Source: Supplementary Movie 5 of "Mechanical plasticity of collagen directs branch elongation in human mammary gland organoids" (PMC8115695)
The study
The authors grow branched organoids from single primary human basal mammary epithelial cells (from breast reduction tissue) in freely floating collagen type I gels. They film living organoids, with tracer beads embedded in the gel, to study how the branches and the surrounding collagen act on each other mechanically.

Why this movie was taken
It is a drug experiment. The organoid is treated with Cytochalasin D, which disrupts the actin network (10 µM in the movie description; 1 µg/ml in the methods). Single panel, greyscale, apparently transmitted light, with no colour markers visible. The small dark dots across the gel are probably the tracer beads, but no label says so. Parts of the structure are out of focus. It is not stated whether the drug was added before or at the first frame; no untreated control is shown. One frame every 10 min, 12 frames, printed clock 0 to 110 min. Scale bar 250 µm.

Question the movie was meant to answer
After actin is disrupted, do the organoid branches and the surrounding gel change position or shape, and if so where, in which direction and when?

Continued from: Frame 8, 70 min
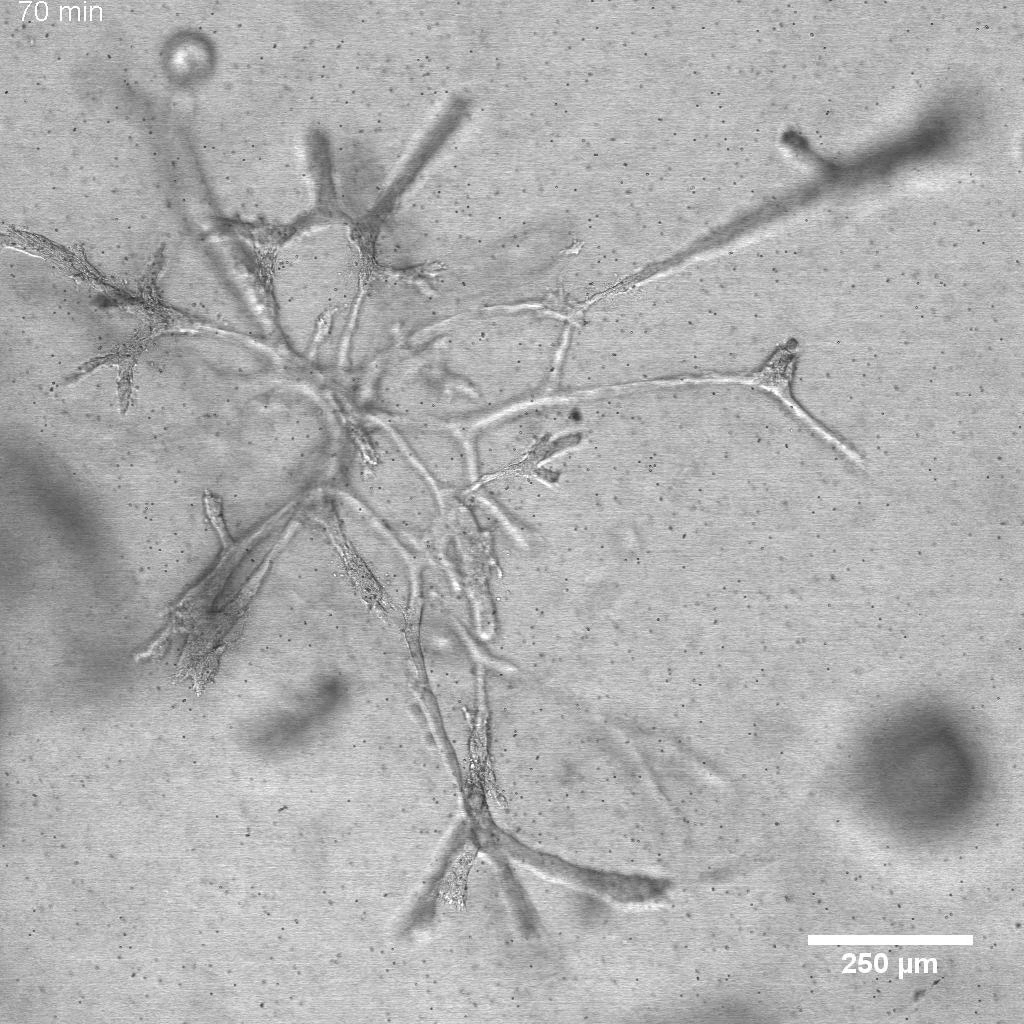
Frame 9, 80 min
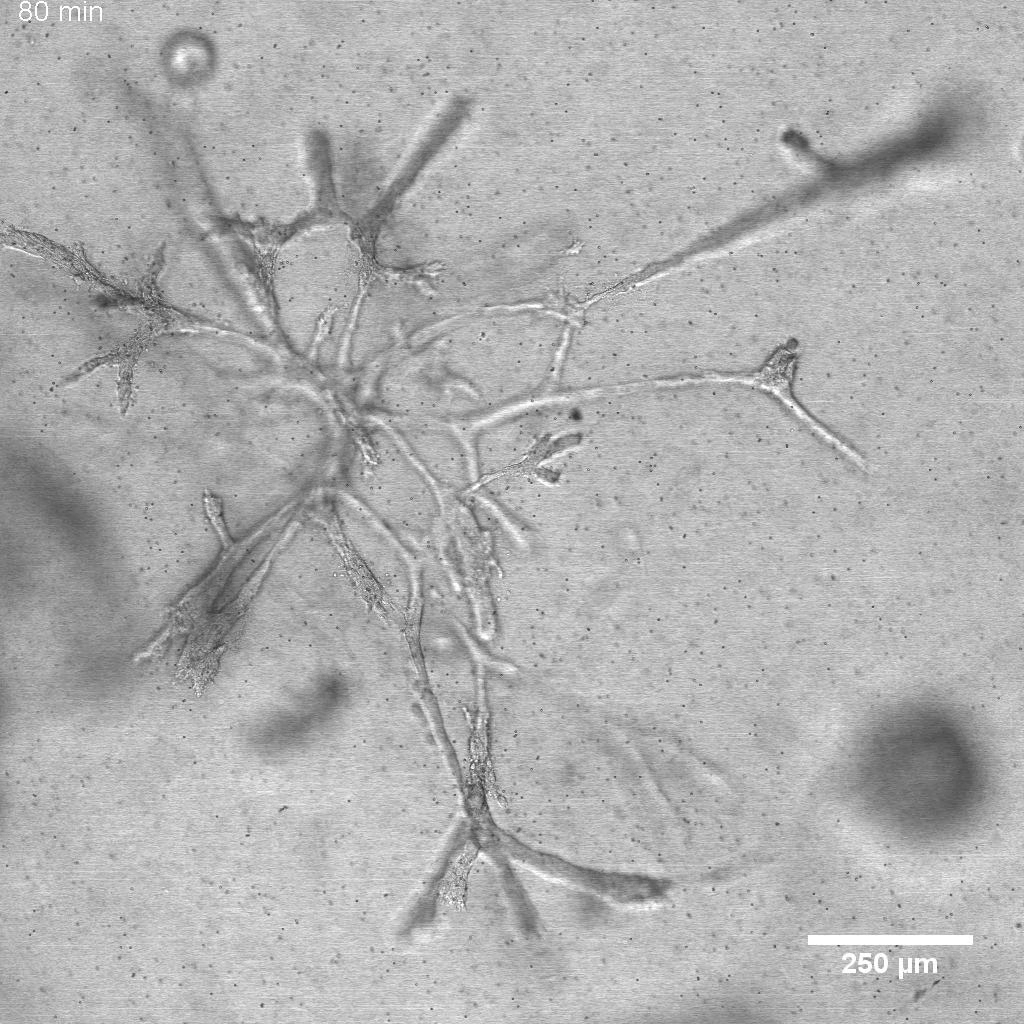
The organoid and its collagen move by half a micrometre or less, still mostly outward, and the in-plane area grows by about 0.06%. The long arms and the matched dots near them, probably tracer beads, keep their positions. The thin side branch of the forked arm looks slightly longer at its end, but its base, the rounded body at the fork and the nearby gel stay put. Deep branches and the arm's edges change contrast in the same interval, so probably more of the branch came into focus; this is not evidence of growth.

The total release can now be set against branch length. The ragged branch opposite the long arms has moved out by about 20 µm in all, some 4% of its reach, and the fan-like branch by a similar fraction. The lower branches have moved 9 to 13 µm, only 1 to 2% of theirs. About half of the gel's expansion so far came in the first ten minutes. Most of the extended form has outlasted the drug, which fits a small elastic strain on top of a largely set cell and matrix architecture, although relaxation in depth or before filming would be missed.

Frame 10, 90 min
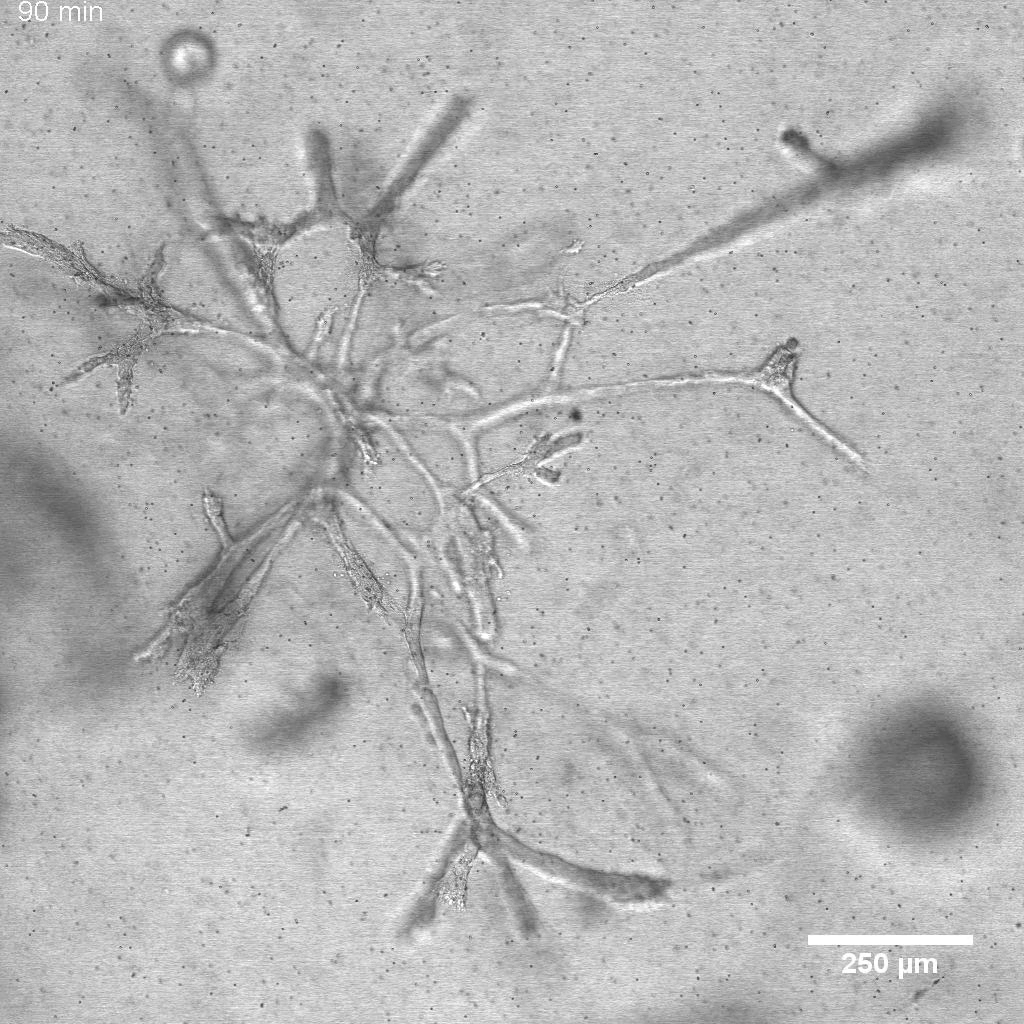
The organoid and its collagen are nearly at rest, with an outward creep of half a micrometre or less and an area growth of about 0.05%. The lower branches were among those displaced in the first 10 min; their fork and tips now move out by only 0.2 to 0.4 µm. Neither a renewed pull nor a large further recoil shows in matrix next to branches that did move.

Collagen still flowing viscously under a large sustained load would probably keep carrying such tips along, so the small step suggests that little net force is left there. The creep still has the same outward sign in most places, so the balance is being approached rather than simply held. Motion in depth would escape notice.

The tips keep their outlines and the branches stay joined to their neighbours. The arched branch near the hub looks less continuous, but its path and ends have not moved and other deep branches change contrast too, so this is probably focus, not breakage.

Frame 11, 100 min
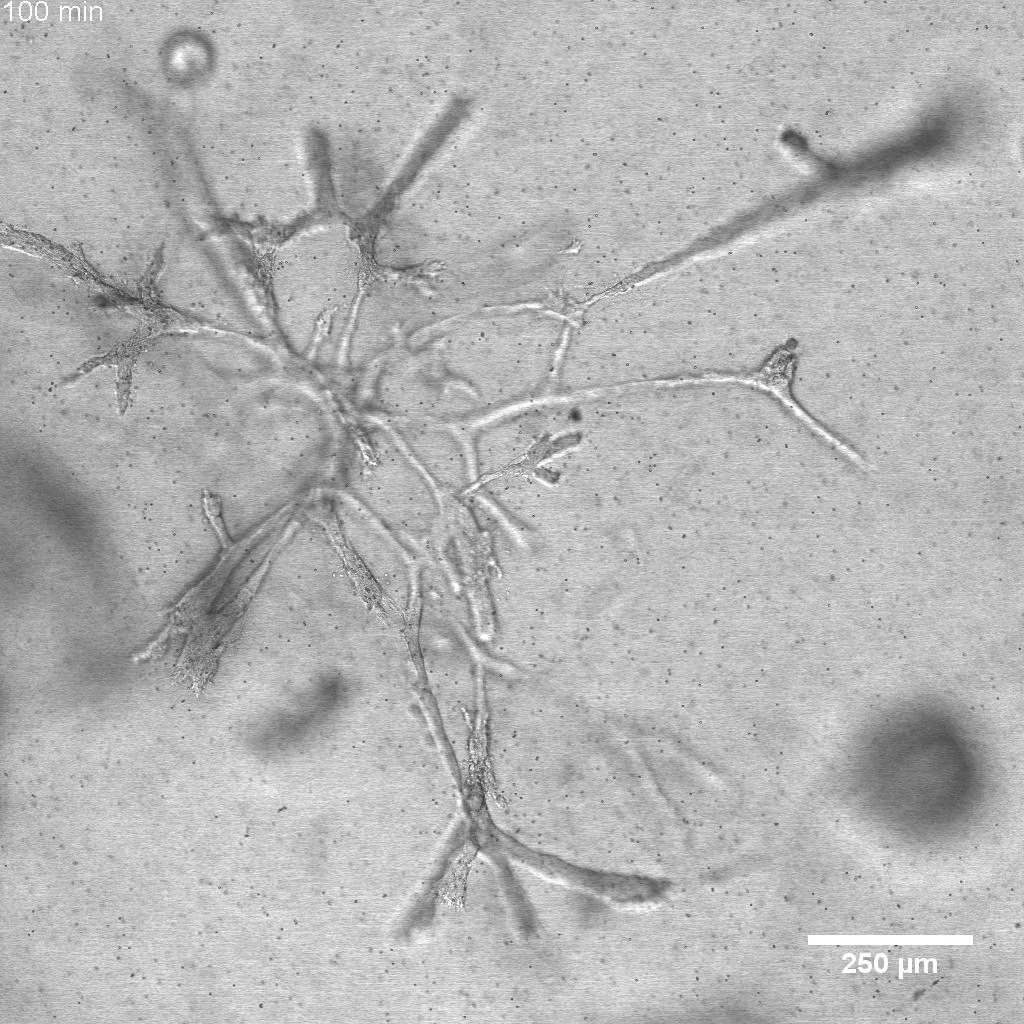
The organoid and its collagen remain nearly at rest. The whole field shifts together by a little over 1 µm, which is drift rather than biology; relative to the hub, branches and gel still creep outward by about half a micrometre or less, with an area growth of about 0.06%.

The arched branch near the hub, which looked less continuous at 90 min, again runs unbroken along the same path. This supports the focus reading: cells whose actin is disrupted would be unlikely to rejoin a torn branch within ten minutes without moving its ends. Cell-cell adhesion, probably backed by keratin filaments, therefore still seems to hold the branches together.

The longest lower branch keeps its tip within half a micrometre, and the splayed cells higher on it keep their ragged outline. Neither delayed recoil nor recovered contraction is visible here. The persistent shape fits lasting remodelling of cells and matrix, but without drug washout or removal of the cells, their separate contributions cannot be told apart.

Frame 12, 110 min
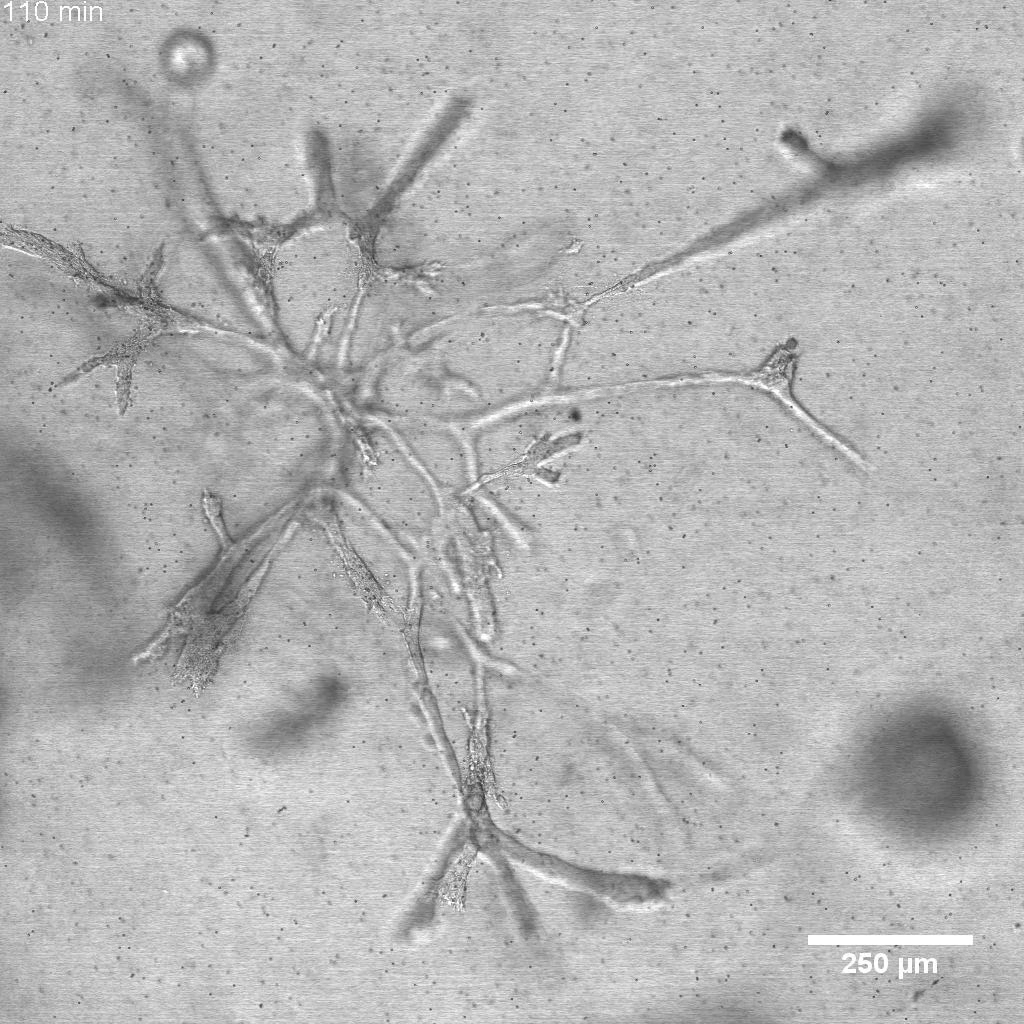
The organoid and its collagen come almost to rest: branches, long arms and dots in the gel, probably tracer beads, move by about 0.2 µm or less, and the area grows by only 0.02%. Force balance is therefore reached near the end rather than early.

Over the whole movie the gel area grew by about 2.7%, roughly half of it in the first 10 min, nearly 80% by 30 min and over 90% by 60 min. The ragged branch opposite the long arms and the round body moved out by about 20 µm and the lower branches by 9 to 14 µm. The fork of the long arm kept its distance from the hub, while the other long arm ended several micrometres closer. This fits loss of actomyosin pull and recoil of a small elastic strain. The rest of the tree outlasts the treatment without obvious collapse, and collagen elsewhere also keeps part of its cell-made deformation after Cytochalasin D (PMC5635002).

Swelling of the floating gel after handling remains possible. In the same study, however, gel around an untreated organoid contracts, and gel under the ROCK inhibitor Y-27632 first expands, so loss of contractility is the likelier cause. The time of drug addition is still unknown.

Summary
Basal mammary cells pull on collagen through actin and myosin II. Integrins anchor this pull to the fibres, and cell-cell junctions pass it along the branches. Structures grown from basal cells shrink floating collagen gels in this way (PMC4582177). The pull draws matrix toward the organoid and can also remodel it permanently. Cytochalasin D should remove the active part and let stored elastic strain recoil.

Here branches and gel expand outward together. Relative to a stable hub, the ragged branch opposite the long arms moves out by 12 µm in the first 10 min and about 20 µm in all; the fan-like branch follows closely, and the lower branches end 9 to 14 µm out. These shifts are 1 to 4% of branch reach. Beads near the tips go the same way, so the tips are carried rather than crawling.

The in-plane area of the gel grows by about 2.7%: half in the first 10 min, nearly 80% by 30 min and over 90% by 60 min. The rest is a slow outward creep that fades by 110 min, so there is no true plateau from 30 min. The tree stays continuous, probably held by remodelled collagen, adhesion and keratin.

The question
The movie answers most of it. Branches and gel both move outward, fastest between 0 and 10 min, and overall shape is kept. The shift is largest on the side opposite the long arms, smaller at the lower branches, and nearly absent along the forked long arm, whose fork keeps its distance from the hub. The other long arm moves several micrometres toward the hub in projection. The 0, 10 and 30 min frames show it best.

The cause is probable, not proved. No matched control or time of addition is given. In the study's other movies, measured in the same way, gel around an untreated organoid contracts at 0 to 0.5% per 10 min early in the film, gel under the ROCK inhibitor Y-27632 expands for about 80 to 90 min, and gels under HECD1 or Marimastat stay still or contract. That favours lost contractility over swelling from handling, although organoid size and stage differ. Relaxation before filming or in depth would be missed.

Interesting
The first is a two-speed release. One phase is faster than the 10 min frame interval resolves, and a slower one fades over roughly 40 min. Collagen alone relaxes almost at once to a residual stress (PMC7612859), so the slow part may reflect gradual drug action, fluid flow or fibre slip. I am confident of both phases, not of their cause. Bead tracking at one-minute intervals, starting before addition, with vehicle and latrunculin arms, would test this.

The second is uneven release. The ragged branch stretches by up to 4%, while the forked arm does not lengthen measurably. Stored strain, remodelling or tilt in depth may differ between branches. The pattern is clear in projection; its cause is not. Three-dimensional bead tracking and collagen imaging would help.

The third is that splayed cells keep their fine points without obvious collapse, although a narrow gap opens at the fork of one arm. Confinement, adhesion, keratin or microtubules may support them, or the drug may act incompletely. In another system collagen bundles also kept residual strain after Cytochalasin D, more so the longer they had matured (PMC5635002). Live F-actin imaging, nocodazole and keratin depletion could separate these.

